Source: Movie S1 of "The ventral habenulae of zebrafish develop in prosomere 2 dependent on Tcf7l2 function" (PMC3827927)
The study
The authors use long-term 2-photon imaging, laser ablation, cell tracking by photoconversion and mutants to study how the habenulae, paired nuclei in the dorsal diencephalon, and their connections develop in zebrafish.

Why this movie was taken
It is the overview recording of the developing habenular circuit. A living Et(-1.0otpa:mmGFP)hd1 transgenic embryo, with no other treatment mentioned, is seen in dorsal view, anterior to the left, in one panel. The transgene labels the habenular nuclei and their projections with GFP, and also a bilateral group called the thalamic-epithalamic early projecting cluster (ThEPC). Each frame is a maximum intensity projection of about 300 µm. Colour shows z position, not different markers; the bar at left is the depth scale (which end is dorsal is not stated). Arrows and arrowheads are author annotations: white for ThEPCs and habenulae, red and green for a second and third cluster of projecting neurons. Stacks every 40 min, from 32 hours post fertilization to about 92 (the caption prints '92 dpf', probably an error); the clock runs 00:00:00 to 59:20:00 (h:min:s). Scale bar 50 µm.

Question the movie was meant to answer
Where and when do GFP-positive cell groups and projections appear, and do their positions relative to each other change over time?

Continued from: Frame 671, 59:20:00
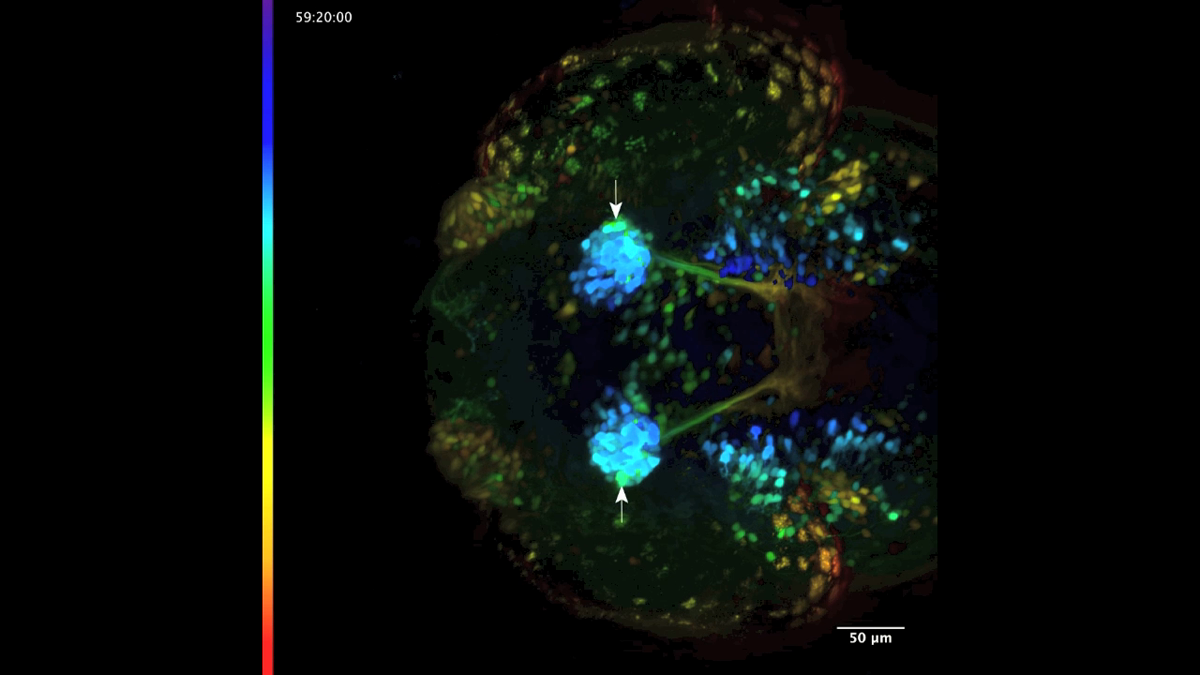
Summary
The habenular circuit sends dorsal diencephalic output to ventral midline targets, and the movie shows its neurons switching on GFP and wiring up in stages. At 00:00 (32 hpf) only the probable olfactory placodes and scattered cells are labelled. By 07:20 one posterior axon has reached and slightly crossed the midline, and axons from the diencephalic region grow posteriorly at roughly 35 µm/h. ThEPCs form a bilateral pair by about 11:20–15:20, while the second cluster and tectal fields light up behind them. ThEPC axon bundles become distinct between 18:40 and 22:40, when the third cluster is also marked. Habenular neurons appear anterior to the ThEPCs from about 16:40 on the left and 20:40 on the right, and are labelled as such at 23:20.

Thin strands from the right second cluster's area near the midline by 19:20. Fibres span it by about 27:20–28:40, form a robust bundle by 38:40, narrow, then broaden caudally by 59:20, probably in the interpeduncular nucleus. From about 46:00 the habenulae become compact, rounded nuclei, leaving the ThEPCs as small lateral remnants in projection. Maturation in place, arrival of medial cells, following of earlier axons and tissue rearrangement probably all contribute.

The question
Partly. The order of appearance is clear: ThEPCs and second cluster (by 15:20), first left then right habenular neurons (16:40–20:40, identified at 23:20), ThEPC tracts and third cluster (by 22:40), then the consolidated midline crossing (38:40). These times record detectable GFP, not neuron birth.

Relative positions do change. Habenular neurons lie anterior to the ThEPCs at 30:40 and still leave them fully visible at 38:40, cover them down to posterior and lateral rims at 46:00, and lie medial to small lateral ThEPC caps at 59:20. On the left, the anterior habenular edge retreats about 16 µm between 46:00 and 53:20, well beyond the 2–5 µm posterior shift of tectum, thalamus and crossing, which favours real displacement. The right edge retreats only about 7 µm, much of which the surrounding tissue could carry. Without cell tracking, the projection cannot show which population moved or exclude new expression and overlap. The companion photoconversion stack shows that ThEPC cells are not lost: at 4 dpf they lie at the lateral and posterior habenular rim and in deeper layers, and the authors assign some to the ventral habenula. The second and third clusters' axons cannot be traced to targets.

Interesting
1. The right diencephalic axon and tract lead, whereas the left habenula lights up about four hours before the right. The two cell groups may follow independent left-right timing, or this may be individual variation. Confidence is low from one embryo. Score many embryos, including ones with reversed or lost Nodal asymmetry, and date neuron birth.

2. The midline crossing forms close to where thin strands from the right second cluster's area first turned medially, narrows to about 15 µm by 42:00, then broadens to roughly 35 µm. Early strands may guide later axons, which bundle before more arrive or branch. I am fairly sure of the shape change, but not its cause. Label single second-cluster, ThEPC and habenular neurons, or ablate each early cluster before habenular axons grow and see whether they still reach the midline.

3. Scattered neurons at about ThEPC depth occupy the diencephalon medial and posterior to the ThEPCs by 30:40, and spread farther between the habenulae by 59:20. They could be thalamic neurons maturing in place, cells dispersing from the ThEPCs, or late cells still on their way to them; in the companion recording, dividing medial cells and one tracked lateral move toward the cluster suggest the last for earlier stages. Their presence is clear; their origin is unknown. Photoconvert the medial cells and the ThEPCs separately, follow both, and stain for thalamic markers.

